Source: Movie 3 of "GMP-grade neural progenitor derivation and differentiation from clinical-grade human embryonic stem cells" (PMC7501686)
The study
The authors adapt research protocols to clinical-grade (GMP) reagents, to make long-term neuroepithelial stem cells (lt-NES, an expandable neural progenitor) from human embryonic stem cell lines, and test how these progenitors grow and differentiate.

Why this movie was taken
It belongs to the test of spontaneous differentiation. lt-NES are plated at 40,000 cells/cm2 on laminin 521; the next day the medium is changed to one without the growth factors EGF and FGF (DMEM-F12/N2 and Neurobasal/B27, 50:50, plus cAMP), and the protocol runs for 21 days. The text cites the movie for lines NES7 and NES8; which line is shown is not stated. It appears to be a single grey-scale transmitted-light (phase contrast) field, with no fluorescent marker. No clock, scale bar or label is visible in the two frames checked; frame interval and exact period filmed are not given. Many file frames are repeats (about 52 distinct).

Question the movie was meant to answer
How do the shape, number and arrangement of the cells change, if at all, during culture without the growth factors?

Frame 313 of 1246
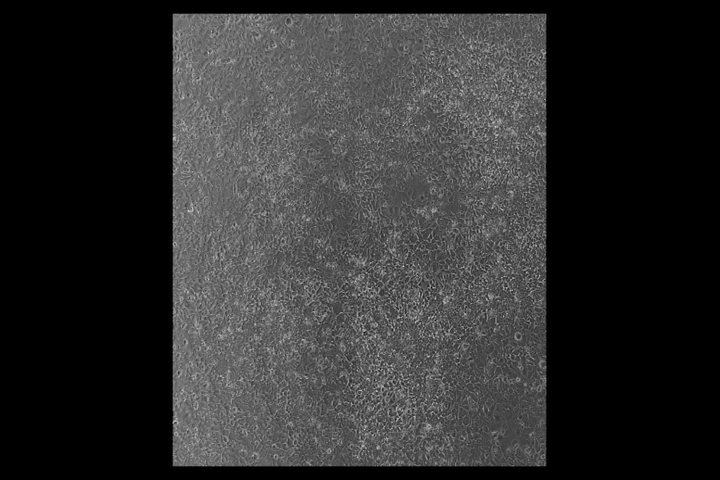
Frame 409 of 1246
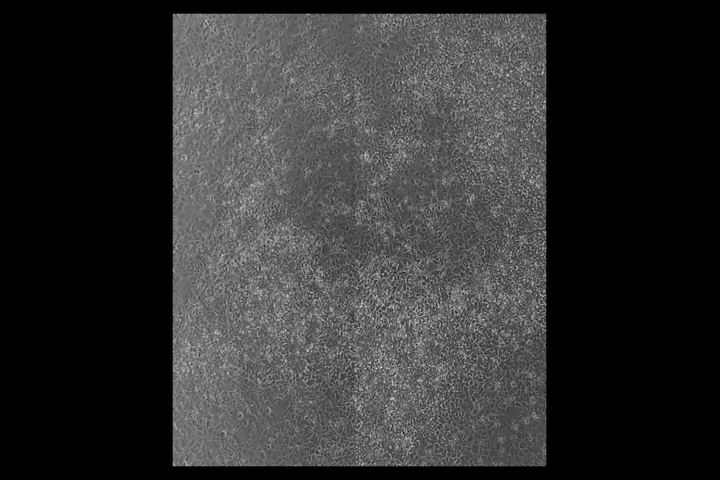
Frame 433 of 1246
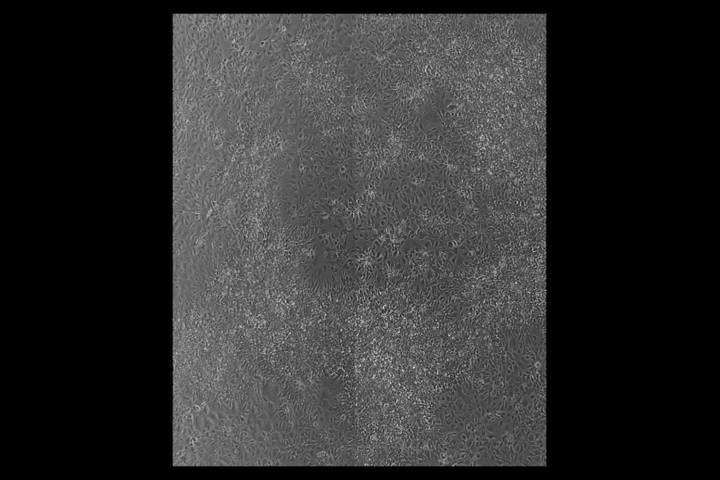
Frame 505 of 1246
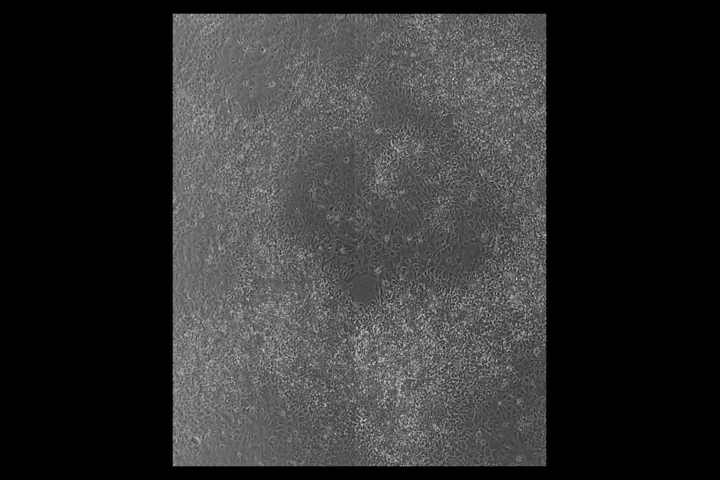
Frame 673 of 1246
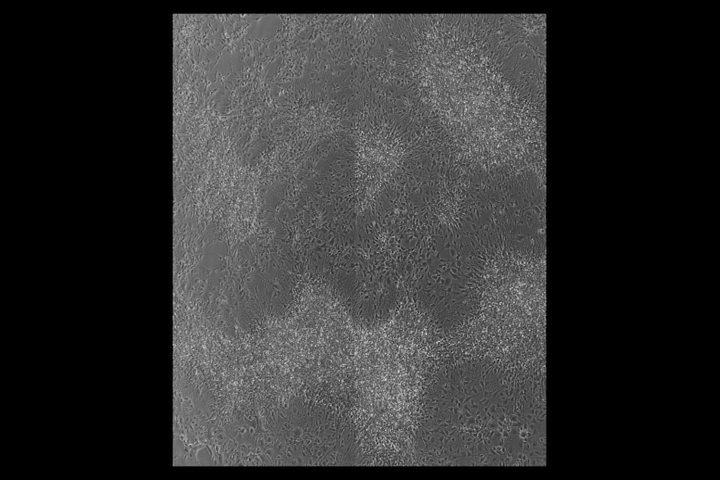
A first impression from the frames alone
The final cell masses appear where the progenitors were already densest, long before the sheet separates. Seen: by frames 245 to 313 the tightest packing lies in an upper patch and a lower-central patch. The two largest masses stand in about the same places at frames 673 to 985. Inference: early uneven density may set where masses form, by local proliferation, seeding density or stronger adhesion, so the separation at frame 601 would amplify an existing pattern rather than start a new one. The notes describe the separation but do not trace it back. Field shifts and tile shading limit the match.

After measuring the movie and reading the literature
Early crowding only weakly predicts later neuron clumps
In one dish of human neural progenitors turning into neurons, one clump grew where cells were crowded throughout, but two of six clumps arose in thinly filled places and crowded places emptied, so early crowding at a fixed spot is a poor guide to where clumps form.

When these human neural progenitors lose their growth factors, they fill the dish, then the sheet breaks into dense masses joined by fibres. The first reader proposed that masses form where cells were already densest long before. As a statement about fixed places, that did not pass the reader's own test: density at frames 241-313 predicts the masses at 985 with an AUC of only 0.51-0.57, within chance (p 0.20-0.46).

The file holds 52 distinct images, nominally 12 h apart. The field jumps sideways and a tile seam makes the right half look denser, so I registered the field and standardised brightness and texture within each tile.

By eye, the top-right and lower-centre patches at 247-322 resemble later masses. Against frame 865 there is a weak signal: AUC 0.57 at 241 (p 0.106), 0.59 at 289 and 0.62 at 313 (p 0.047 and 0.017, uncorrected). Frame 1 does as well (0.60). Prediction rises only later, to 0.73 at 505 and 0.85 at 649. The measure reaches 0.94 at 769, so it can find a strong match.

Counting places at 313, 4 of 6 masses were above their tile average and 2 of 6, left and centre, below it. Of four hand-picked gaps, 2 had been above average, and the one left of centre had been very dense. Of the reader's two named masses, 1 of 2, the lower-central, was clearly dense throughout; the upper was dense at 241 but near average at 289-313. In the left tile the early and late maps are uncorrelated.

The pattern moves. In the right tile it shifts about 36 px downward from 313 to 865. Following movement backward gives an AUC of 0.71-0.72, above all 11 whole-chain refits of scrambled maps and all 12 partial ones (maximum 0.65). A stricter last-step control reached 0.71 against 0.72. Early density may therefore be carried with the tissue, but one gap stays dense and one mass sparse even so, and stage drift is not fully excluded.

What is seen is pattern and movement in one field. The cause is untested: seeding, proliferation, adhesion and traction cannot be separated, and neither other movie can test repetition.

The source text read and Figs. 3 and 4 do not trace masses back. The idea that migration amplifies local density variations is in print for rat neurons (PMC6783273). What remains is a weak, single-well case of a known kind.

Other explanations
1. Early density fixes where masses form in the dish (first reader's strong reading), about 12%. For: 4 of 6 masses above average at 313; lower-central dense throughout; eye match in the right tile. Against: AUC 0.51-0.57, p 0.20-0.46 against 985; 2 of 6 masses start sparse; 2 of 4 gaps start dense; left tile r about 0.
2. Optics, about 12%: tile contrast and shading make the same places look dense in every frame. For: raw texture correlation 0.52-0.64 falls to about 0.2-0.45 after tile or column correction; frame 1 predicts as well as 313. Against: a remainder survives at 865; content moves at field jumps.
3. Chance in one field with six masses, about 11%. For: n = 1 well, uncorrected p values, several above 0.1, refit nulls of only 11 and 12. Against: the sign is positive in most brightness and texture comparisons.

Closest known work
Nearest: PMC6783273 (opened). In its growth model for rat cortical networks, directed migration 'amplified statistical variations in the local cell density and led to clustering'; cultures clustered over about three weeks. Same: the proposed idea. Differs: rat neurons, and in the passages read no early-to-late position map. Left as new here: only a weak early-to-late map in one human progenitor well, with counterexamples.
PMC3904852 (opened): locust neurons cluster through neurite tension; seeding density determines spatial organisation. Differs: species, sparse neurons.
PMC9578684 (opened): human iPSC neurons go from homogeneous to clustered and clusters shift position. Differs: no density prediction in the passages read.
PMC3260177 (opened): lt-NES after growth-factor withdrawal form neuron clusters with radial axons; endpoint only.
PMC11923915 (opened): mouse neural progenitors accumulate by nematic flow in patterned channels; a different route to crowding, not tested here.

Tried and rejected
The first reader's 985 test came out at chance. Pixel-level phase correlation fails between early images because cells change too much in one step. Raw texture correlations were rejected as inflated by the left-right gradient and seam; vertical roll/flip nulls were replaced by tile-wise 2D nulls. Spot-count and coverage measures gave near-chance prediction at confluence and are weak tests. The last-step refit null (0.60, max 0.71 of 40) was too narrow, so whole-chain refits were run, but only 11 and 12 fitted in the time limit. Movie 2 (proliferating progenitors) formed no masses; its early density did not predict the late pattern (r -0.01 from frame 1, 0.48 from frame 120), a weak control because magnification and duration differ. Movie 1 shows plated embryoid bodies, whose positions are imposed at seeding. Not possible here: replicate wells, seeded density patterns, nuclear counts.

